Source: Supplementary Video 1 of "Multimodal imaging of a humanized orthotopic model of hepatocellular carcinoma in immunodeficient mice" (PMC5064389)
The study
The authors inject luciferase-expressing human hepatoma cells (Huh-7-Luc) into the livers of immunodeficient mice and examine the resulting tumors with several imaging methods, including bioluminescence, MRI, microtomography, ultrasound and endomicroscopy.

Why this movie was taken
It shows the surface of an intrahepatic Huh-7-Luc tumor in a living NMRI-nu mouse, filmed by probe-based confocal laser endomicroscopy (Cellvizio) 14 days after cell injection. A companion movie shows healthy liver filmed in the same way. There is one greyscale panel: the round area is the field of view of the probe, and the black surround is outside it. Grey level reflects the detected signal; the main text does not say which fluorescent dye, if any, was given. The probe is used on live tissue, so the view may shift. Scale bar 20 µm. No clock is printed and the frame interval is not stated; about half of the file's frames are duplicates.

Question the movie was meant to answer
What do the tissue and its vessels look like at the surface of the tumor, compared with healthy liver?

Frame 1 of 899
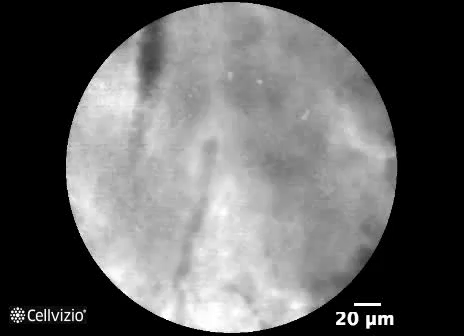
The tissue here is a two-week-old human hepatoma growing in a living mouse liver, where Huh-7 cells depend on vessels supplied by the host. In healthy liver, plates of hepatocytes alternate with a regular mesh of sinusoids, capillaries several micrometres wide whose fenestrated endothelium lets plasma reach the cells. Hepatocellular tumors commonly lose that order: the malignant cells pile into masses, and their vessels become uneven in calibre, spacing and perfusion. The recording can test whether the vessels at the tumor surface look altered, and whether blood moves there.

The tissue in this first view forms a patchy, mostly continuous mass without clear cell borders or a plate-and-sinusoid mesh. That absence is not a tumor sign by itself, because the companion film of healthy liver is also mottled and resolves no clear mesh. What stands out more is the vessels: two elongated dark tracks, one about 9 µm wide and another about 17 µm at its widest, narrowing and fading along its length. These are probably vessels, dark because red cells absorb light and exclude signal (in other tumors, haemoglobin absorption alone can outline vessels, PMC4757793), but clefts or folds remain possible. The fading may mean that the track dives out of the focal plane. Small bright spots could be cells, debris or autofluorescent granules. With the dye unspecified, brightness cannot be read as perfusion, and a single frame cannot show flow.

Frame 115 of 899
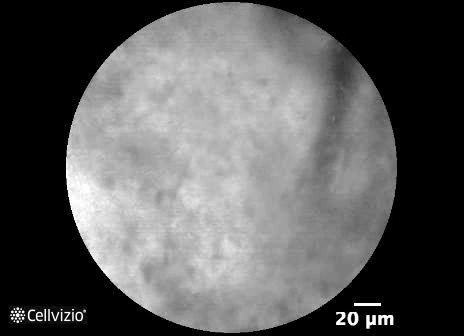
The tumor's internal structure has not visibly changed; the probe is being moved across its surface, so these differences come from place and depth, and they show how uneven the tissue is. A finely stippled patch appears first, with dozens of round dark dots about 6 µm across, roughly 10 µm apart, in a brighter meshwork. The dots could be nuclei or small cells, or capillaries cut across. A dark area more than 80 µm across follows.

Then a small vessel, thin and beaded at first, proves to be part of a capillary loop: a finer curved vessel leaves its side and bends around a tissue island roughly 50 µm across. Last comes a spindle-shaped track about 20 µm wide, beside a second blurred track that converges on it, tapering and blurring as it shifts through the view. Such unequal calibre and spacing would fit the disorganised vessels described in other hepatocellular tumors, and the taper probably marks a vessel leaving the focal plane. The large dark area might be pooled blood, necrosis or poor probe contact. No moving cells can be followed inside the tracks, so perfusion remains untested.

One correction: several bright specks keep their positions in the probe's field while the tissue slides past, so they probably belong to the probe tip, not to tumor or blood cells.

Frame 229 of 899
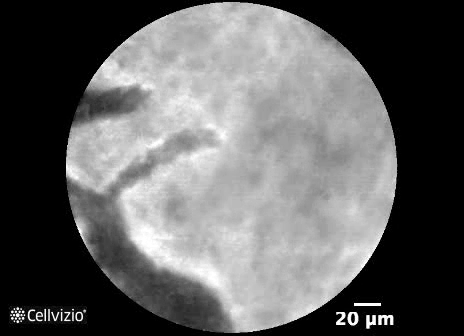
The tumor surface carries blood vessels of very unequal size, and one small branch appears to fill with red cells. As the probe moves on, a smooth, winding vessel about 15 µm wide passes through view, its blurred ends probably dipping below the focal plane. A much larger trunk, about 35 µm wide, then appears. Sinusoids are not resolved in the broad tissue between them, which says little because this probe may not resolve them in healthy liver either. Sharply dark vessels of such different size are better evidence for a disorganised supply.

The clearest change is beside the trunk. With the tissue shifting only about 10 µm, the branch goes from a thin, beaded line, split at its base, to a continuous channel about 12 µm wide joining the trunk. Beads near red-cell size, then a solid dark column, suggest that cells entered as probe pressure eased, although a focus change could look similar. The junction makes clefts or folds unlikely for these tracks. Flow direction remains unresolved.

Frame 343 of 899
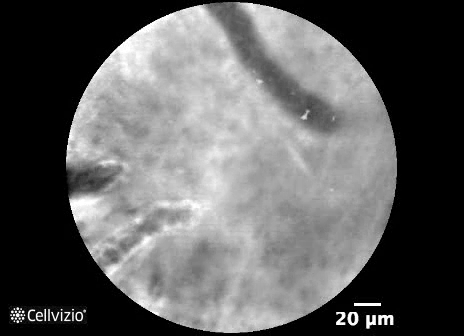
The contents of the small tumor vessels look changeable, while the winding vessel seen earlier returns evenly dark. As the tissue slides back about 60 µm, the trunk leaves view and the winding vessel, about 15 µm wide, comes back to nearly the place it had before the trunk appeared. It is the same vessel, and its similar calibre and dark content on the second visit suggest a lasting, blood-filled channel.

The branch goes from a solid dark channel to a grainy, bright-rimmed one, and it is still beaded now. Its stubby neighbour turns mottled, then dark again, as the tissue shifts roughly 20 µm and largely returns. This reversal suggests that probe contact squeezes red cells out of narrow, soft vessels and lets them back, although changed focal depth could produce the same look. My earlier reading of the branch filling therefore remains tentative, and nothing here shows steady flow.

Thin bright strands beside the winding vessel move with the tissue and may be collagen. The specks over that vessel stay fixed to the probe, so they are not blood cells.

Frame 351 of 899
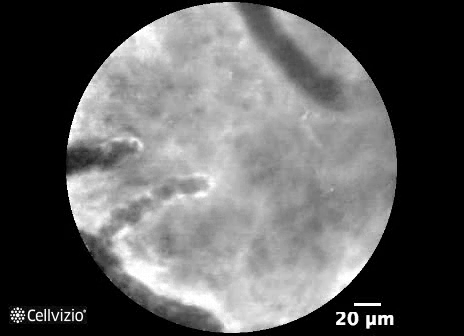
Blood cells are probably moving through the small branch, which still opens into the trunk now that a tissue shift of about 20 µm has brought the trunk back to the edge of view. The branch's dark contents regroup repeatedly: a nearly continuous column becomes notched, breaks up near its far end, then separates into clumps roughly 8–10 µm wide. Its curved outline and bright rim largely persist, and some of this regrouping happens while the tissue barely shifts. Passing red cells or small aggregates would explain this better than squeezing alone, so I would now give pressure, offered earlier as the main cause, a smaller role, though small focus changes could still contribute.

The tip of the neighbouring vessel also alternates between tapered and lobed, as if its contents were rearranging. The rims may be cell-poor plasma or vessel wall; without a known dye I cannot tell. The larger curved vessel stays evenly dark, perhaps because its packed cells cannot be resolved, so uniformity does not mean stasis. No individual clump can be tracked, leaving flow direction and speed unknown.

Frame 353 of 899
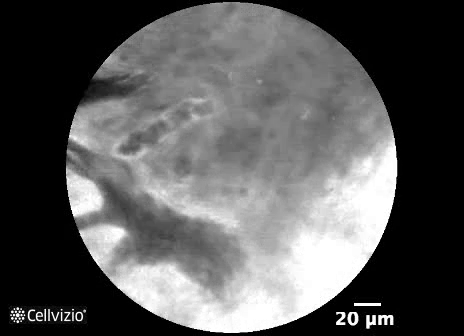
The tumor's trunk vessel proves to be part of a branching network. As the tissue slips about 55 µm past the probe in one step, the trunk comes into view with at least two feeding or draining limbs, one about 10 µm wide, merging into an irregular channel roughly 40 µm across that narrows and blurs, probably as it leaves the focal plane. Such abrupt calibre changes fit a disorganised tumor supply, though a sinusoidal outlet into a larger vein can look similar.

The small branch keeps its row of dark clumps and bright rim, supporting separate red cells or small aggregates inside, but one step cannot show flow. A bright gap now separates its base from the trunk, so my statement that it still opens into the trunk was too firm; the junction may be briefly cell-poor or out of focus. Lengthwise streaks in one limb might be streaming cells, or motion distortion. The very bright tissue beside the trunk could be stroma, leaked dye or less blood-shaded parenchyma.

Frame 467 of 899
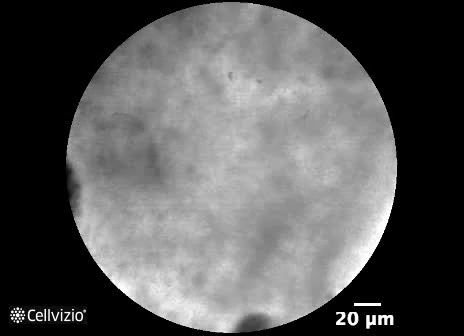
Blood content varies from moment to moment in the vessels joining the tumor's trunk, while the trunk itself stays filled. The small beaded branch, cut off a moment ago, meets the trunk again and then turns grainy and pale. The narrow limb, about 10 µm wide, breaks into an isolated dark segment, then rejoins the trunk as a continuous column; the wider limb goes from pale and grainy to densely dark. Red cells are probably entering and rearranging, although probe pressure or focus could contribute. The thin bright rim survives these changes, which favours vessel wall or surrounding matrix over plasma.

The trunk curves smoothly and its tip fades, probably as it dives. Beyond it, the probe reaches mottled tissue with little visible supply across the roughly 245 µm field: one thin dark streak, probably a fine vessel, that blurs into a vague patch, and then two dark bodies entering at the edge. Such sparse supply could limit oxygen, but deeper or compressed capillaries may be hidden.

One correction: the intense brightness beside the trunk faded quickly, making leaked dye or stroma unlikely and an imaging effect more probable.

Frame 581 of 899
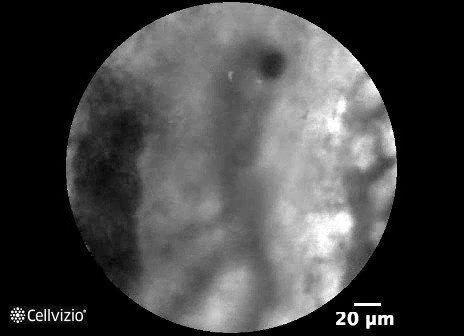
The tumor's vascular supply changes sharply over short distances, because poorly vascularised tissue lies close to a dense network. One dark body noted at the edge proves to be the bend of a hooked vessel about 20 µm wide, which forks into two limbs around a bright tissue island. Its compact, dark end probably marks where it turns steeply in depth. As tissue movement slows, the shaft becomes paler and broader while this end stays dark. Defocus or flattening under the probe explains that better than active dilation.

Alongside, dark channels roughly 8–17 µm wide surround bright islands about 15–25 µm across, probably single cells or small clusters. They could be tumor capillaries, or widened sinusoids in host liver at the tumor margin. My earlier suggestion of sparse supply therefore applies only locally, since some of this surface does carry a mesh. The sharply edged dark area opposite, about 50 µm wide, could be pooled blood, necrosis or poor contact. No flow can be followed.

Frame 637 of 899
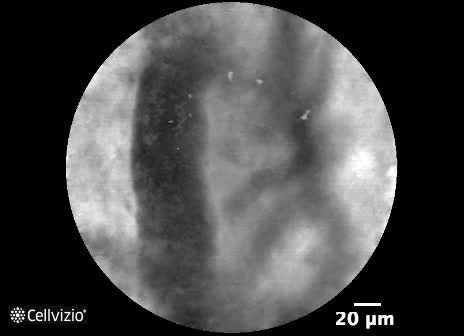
A large blood vessel probably runs through this part of the tumor surface. As the tissue slides sideways, the dark area acquires a second smooth edge and becomes a gently curving band about 50–55 µm wide and over 200 µm long. I listed pooled blood, necrosis or poor contact for it earlier; two nearly parallel borders now make a blood-filled vessel likelier, though a cleft or fold is still possible.

Beside it runs the hooked vessel's blurred shaft, with limbs that loop around the bright tissue island. A side branch roughly 8–10 µm wide sharpens, visibly leaving that shaft and slanting toward the large vessel, then blurs again, more likely through focus than filling. It could link the two vessels, but its far end fades before the band and no junction there is visible. Large and small channels so close together fit the uneven calibre seen before.

The tissue is briefly almost still, yet no cell stream can be followed. The band's grainy interior therefore establishes neither flow nor stasis, and its brightest specks stay fixed to the probe.

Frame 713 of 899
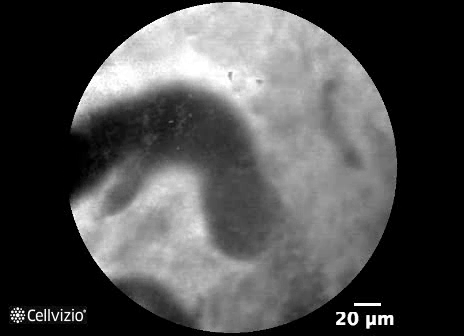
The tumor's large-calibre blood supply continues past the band described earlier, turning sharply, changing depth and gaining a thick neighbour. As the tissue slides past the probe, the band widens sideways into a grey bridge that reaches toward the hooked vessel's shaft, so the two probably connect, although overlap at different depths would look alike. The band then pales at one end, and a blunt, dark limb about 45–50 µm wide appears just beyond it. A faint strip runs between them, so they are probably one vessel that dips below focus, or two overlapping. A further slide shows the limb bending into a trunk about 60 µm wide, with a stubby side branch about 20 µm across. This branching makes a cleft or fold less likely here. The blunt end held its shape while the tissue barely moved; it could mark a steep turn or a blind-ended, dilated tumor vessel.

On the inner side of the bend, a second smooth, curving vessel about 30 µm wide enters, its end first grainy and bright-rimmed, then solidly dark, as small branches looked when their blood content or focus changed. On the outer side the tissue carries only one thin vessel, about 10 µm wide, so calibre and spacing remain very uneven.

One correction: the dark band's fine grain largely repeats at the same probe positions over different vessels, so it is mostly a probe pattern, not blood cells. Flow remains unresolved.

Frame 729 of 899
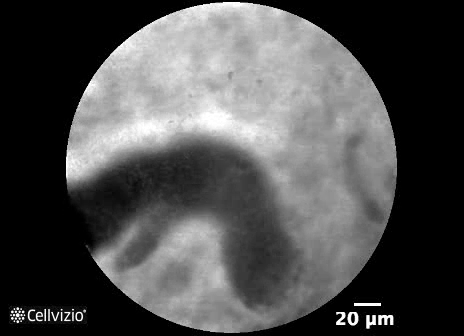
The big tumor vessel keeps its form as the tissue slides about 40 µm, so the sharp bend and roughly 60 µm calibre are probably anatomy rather than momentary squeezing by the probe. The side branch, the bright sliver separating it from the trunk and the thin vessel across the bend all travel with it, giving no sign of narrowing, emptying or filling.

Only the blunt limb changes its outline. Its outer side first gains a shoulder-like bulge, then turns hazy and grainy while the tip looks more tapered. Its length and width hardly change, so a shift in focal depth over a limb that turns downward is likelier than wall movement, though rearranging red cells could contribute. A faint rounded patch about 25 µm across becomes clearer inside the bend, perhaps a deeper vessel.

Specks that were bright over blood now appear dark over tissue at the same probe positions, confirming that they are not cells. Flow still cannot be read.

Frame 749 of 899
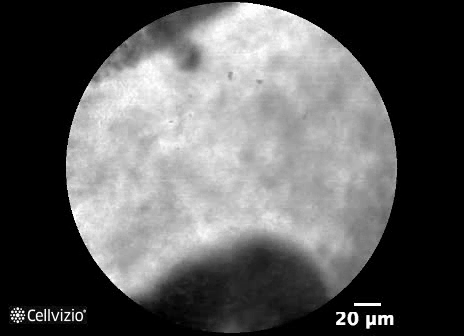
The tumor tissue between two large vessels appears to have little local blood supply of its own. The bent trunk, its side branch and the bright sliver between them first drift together by about 45 µm, with no clear filling or emptying, and a dark knob about 18 µm wide comes into view on the far side. A single jump of roughly 50 µm then brings in a second dark structure with an uneven, grainy border, next to the knob. It is probably another blood-filled vessel, and the knob a short branch or a vessel turning in depth, though only an edge is visible, so a blood pool or a cleft is possible.

About 120 µm of mottled tissue without distinct vessels separates the two. The middle lies about 60 µm from either side. In human head and neck tumors, hypoxia was often found 50–200 µm from vessels, and in some within 50 µm (PMC2363504), so this patch could be well supplied or already short of oxygen, depending on whether both vessels carry flow. Vague darker patches may be deeper capillaries.

The trunk's more humped outline after the jump is probably scan distortion, not dilation. Flow remains unread.

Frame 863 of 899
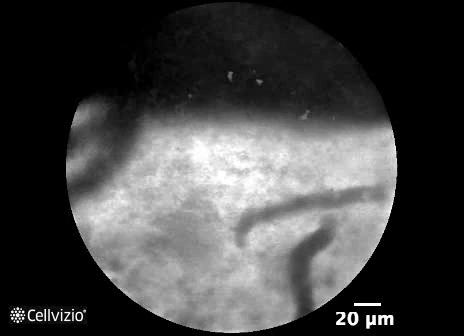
The tumor surface proves well vascularised here, so the sparse supply I described last applies only to that patch. As the tissue slides past, a network of vessels roughly 10–27 µm wide appears, first as a straight vessel beside a zigzag trunk and winding limbs, then as channels that cross and fork. The crossing is darker than either arm, and one channel is blurrier, so some vessels probably pass over each other instead of joining, though a true junction is possible. Sharp turns and uneven calibre fit disorganised tumor vessels.

Several apparent vessel ends prove temporary. The straight vessel's dark column lengthens to the edge of view, then shortens again. Later, with the tissue shifting only about 3 µm, a winding limb that looked blunt gains a pale continuation about 45 µm long, and the zigzag trunk's limb also lengthens, while its shaft barely changes. Red cells may be re-entering compressed segments, but a slight tilt or focus change of the probe could reveal the same segments. Farther on, beyond a fork, a branch about 15 µm wide ends bluntly just short of a hooked vessel about 10 µm wide. Both ends keep their form as the tissue moves; they too may continue unseen, although blind-ended sprouts cannot be excluded. I see no cell stream.

Last, a nearly black area over 85 µm deep enters, with a blurred curved limb beside it. It could be a very large vessel, pooled blood or lost probe contact.

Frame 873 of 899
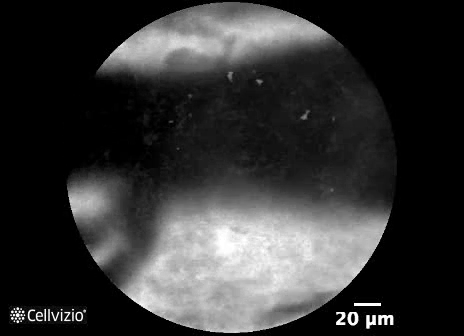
The dark area is probably a very large blood channel at the tumor surface. As the tissue slides, a far bank appears, enclosing a band roughly 75–120 µm wide, so simple loss of probe contact, one of my earlier options, is now less likely. The curved limb beside it, about 25–30 µm wide, appears to open into the band, as a tributary would. Such a trunk could be a dilated tumor vessel or a large host vein, although a blood pool or a furrow between tissue lobes would also give blurred banks.

On the far bank, a rounded, paler body about 35 µm across borders the band, with a thin dark strand beside it; these may be branches lying partly out of focus.

Late on, the band suddenly looks wider, but the displacement grows progressively from the far bank through to the hooked vessel. Motion during the scan explains that stretching better than dilation. No moving blood cells can be followed, so flow remains unresolved.

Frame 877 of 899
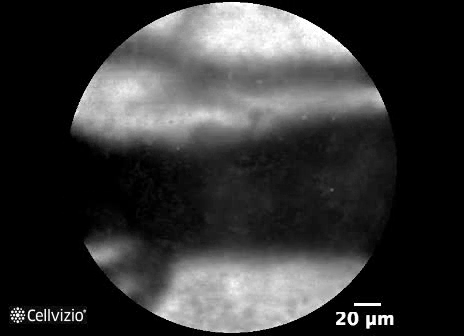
The large channel keeps its continuous dark content and its junction with the tributary as the tissue slides roughly 35–55 µm, so it behaves as one stable anatomical structure, probably a blood-filled trunk. Midway along, the band goes from about 90 to 80 µm wide and then holds there. The far bank has shifted more than the near bank, as expected if the earlier scan stretching is relaxing, so this is not good evidence of vessel constriction.

Beyond the far bank, the tissue now shows a second, greyer vessel about 20 µm wide, running nearly parallel to the trunk and broadening into a forked patch. Its soft edges and paler interior suggest that it lies deeper, under bright tissue. The rounded body noted earlier is open to the band along one side, so it is probably a shallow side pocket or branch mouth. The thin strand beside it points toward the grey vessel, but no connection is visible. Flow remains unresolved.

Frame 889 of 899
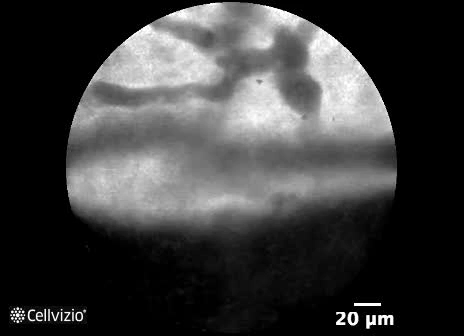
Small surface vessels lie just beyond the large trunk, and their visible blood content drops and returns within a few frames. As the tissue slides about 60 µm, a two-lobed vessel with lobes about 25–30 µm wide appears, then a thin link beside it. Both almost vanish near the end of the slide, during a step of only about 6 µm, while the grey vessel and the slanting branch that joins it stand out more sharply. The two-lobed vessel then returns dark over a further 20 µm slide, joined to winding limbs about 12–15 µm wide, as the grey vessel pales.

This opposite behaviour supports the grey vessel lying deeper. Either the depth of focus moved between two layers, or the probe pressed down, emptying the surface layer of red cells and bringing the deeper one nearer; one clump there stayed dark when the rest vanished. Active constriction is less likely.

The lobes suggest irregular, dilated tumor capillaries, although widened host sinusoids remain possible. The trunk showed no clear width change before its near bank left view. Flow is still unresolved.

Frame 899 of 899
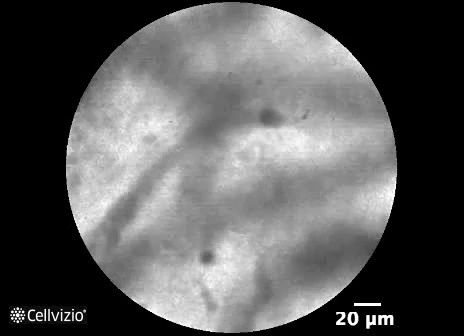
The small surface vessels form a connected network, and their blood content again looks changeable. As the tissue slides about 300 µm, the two-lobed vessel proves to be a meeting point of several limbs, so my reading of its lobes as dilated capillaries was too strong; they may partly be junctions. Early on, its lobes and one limb turn paler, leaving dark clumps roughly 10 µm wide, probably packed red cells, although focus could contribute. A pale stub reaches the grey vessel and may link the two layers.

Farther on, vessels about 12 µm wide meet at a three-way node around tissue islands some 50–80 µm across. That is wider than the one or two hepatocytes usually separating healthy sinusoids, and would fit a remodelled tumor supply, but finer sinusoids inside the islands may be unresolved, so spacing alone does not settle it. A dark, branching network this sharp is nevertheless unlike the faint vessels in the healthy-liver film.

Last, blurred, broader channels replace the sharp mesh, probably lying deeper. Two round dark spots remain sharp; one, about 11 µm across, travels with the tissue at the end of a faint channel, so they are perhaps vessels turning steeply inward. Blood-filled vessels are convincing, but sustained flow was never demonstrated.

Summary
This two-week-old human hepatoma draws its blood from mouse vessels, seen as dark channels, probably because red cells absorb light and exclude signal. Times are frame numbers, since the interval is unknown. The probe moved almost continuously, so most changes are new places or depths rather than tissue responses. Frames 1–229 show patchy tissue with a small capillary loop, a winding vessel about 15 µm wide, then a trunk about 35 µm wide; the winding vessel returns near frame 273. Around frames 205–411, small branches beside the trunk switch between continuous, beaded and clumped contents; red cells are probably rearranging, with probe pressure and focus contributing. Larger channels about 50–60 µm wide, and a neighbour about 30 µm wide, follow near frames 637–749, next to tissue without distinct vessels. Frames 751–863 cross a network of vessels 10–27 µm wide, some of whose dark columns lengthen or shorten. A blood-filled trunk, or possibly a furrow, about 75–120 µm wide follows. By frames 889–899, small vessels form a connected mesh over probably deeper channels. Sustained flow was never demonstrated, and no vessel convincingly constricted or dilated.

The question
The movie answers this best for vessels. The tumor surface is mottled, nearly continuous tissue without clear cell borders, crossed by dark vessels of very uneven calibre, spacing and course. Frame 351 shows a beaded branch near smooth, larger vessels; frame 637 a broad channel beside narrower limbs; frame 863 thin, sharply bent vessels near a very large dark channel. Healthy liver filmed the same way is also mottled, but it shows only occasional faint, blurred dark patches. Clearly dark area took up a median of about 5% of the tumor field against 0.3% of the healthy one, although brightness scaling and focus may differ between films. This supports the authors' description of a strongly vascularised tumor surface. The tissue between vessels is harder to judge: the authors call healthy liver regular and the tumor disorganised, but neither film resolves a clear plate-and-sinusoid mesh across its views, despite local networks in the tumor at frames 581 and 899. Host liver at the margin, perfusion and malignant cell identity cannot be settled.

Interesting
First, blood content changes while the tissue barely moves: clumps regroup in a small branch near frames 343–353, and a pale continuation about 45 µm long appears beyond a blunt-looking limb between frames 779 and 785, with under 4 µm of shift. This could mean intermittent red-cell flow, or pressure and focus. I am confident that the appearance changed, but unsure of flow. Labelled red cells filmed with a stationary probe at controlled pressure would test it.

Second, poorly vascularised tissue about 120 µm across lies between large vessels (frame 749), yet networks appear elsewhere. Its middle, about 60 µm from either side, falls within the 50–200 µm range where hypoxia was often found in human head and neck tumors (PMC2363504). I am not confident it is hypoxic, because deeper capillaries may be hidden. Plasma dye with depth stacks, then pimonidazole and CD31 staining, would show whether oxygen falls there.

Third, some vessels end bluntly (frames 713 and 863), and round dark spots 11–15 µm across appear in frame 899. They could be sprouts or vessels turning inward. At least one blunt-looking limb proved to continue, so an unseen continuation is likelier, with moderate confidence for the blunt ends and low confidence for the spots. Lectin perfusion and cleared-tissue imaging would separate these possibilities.

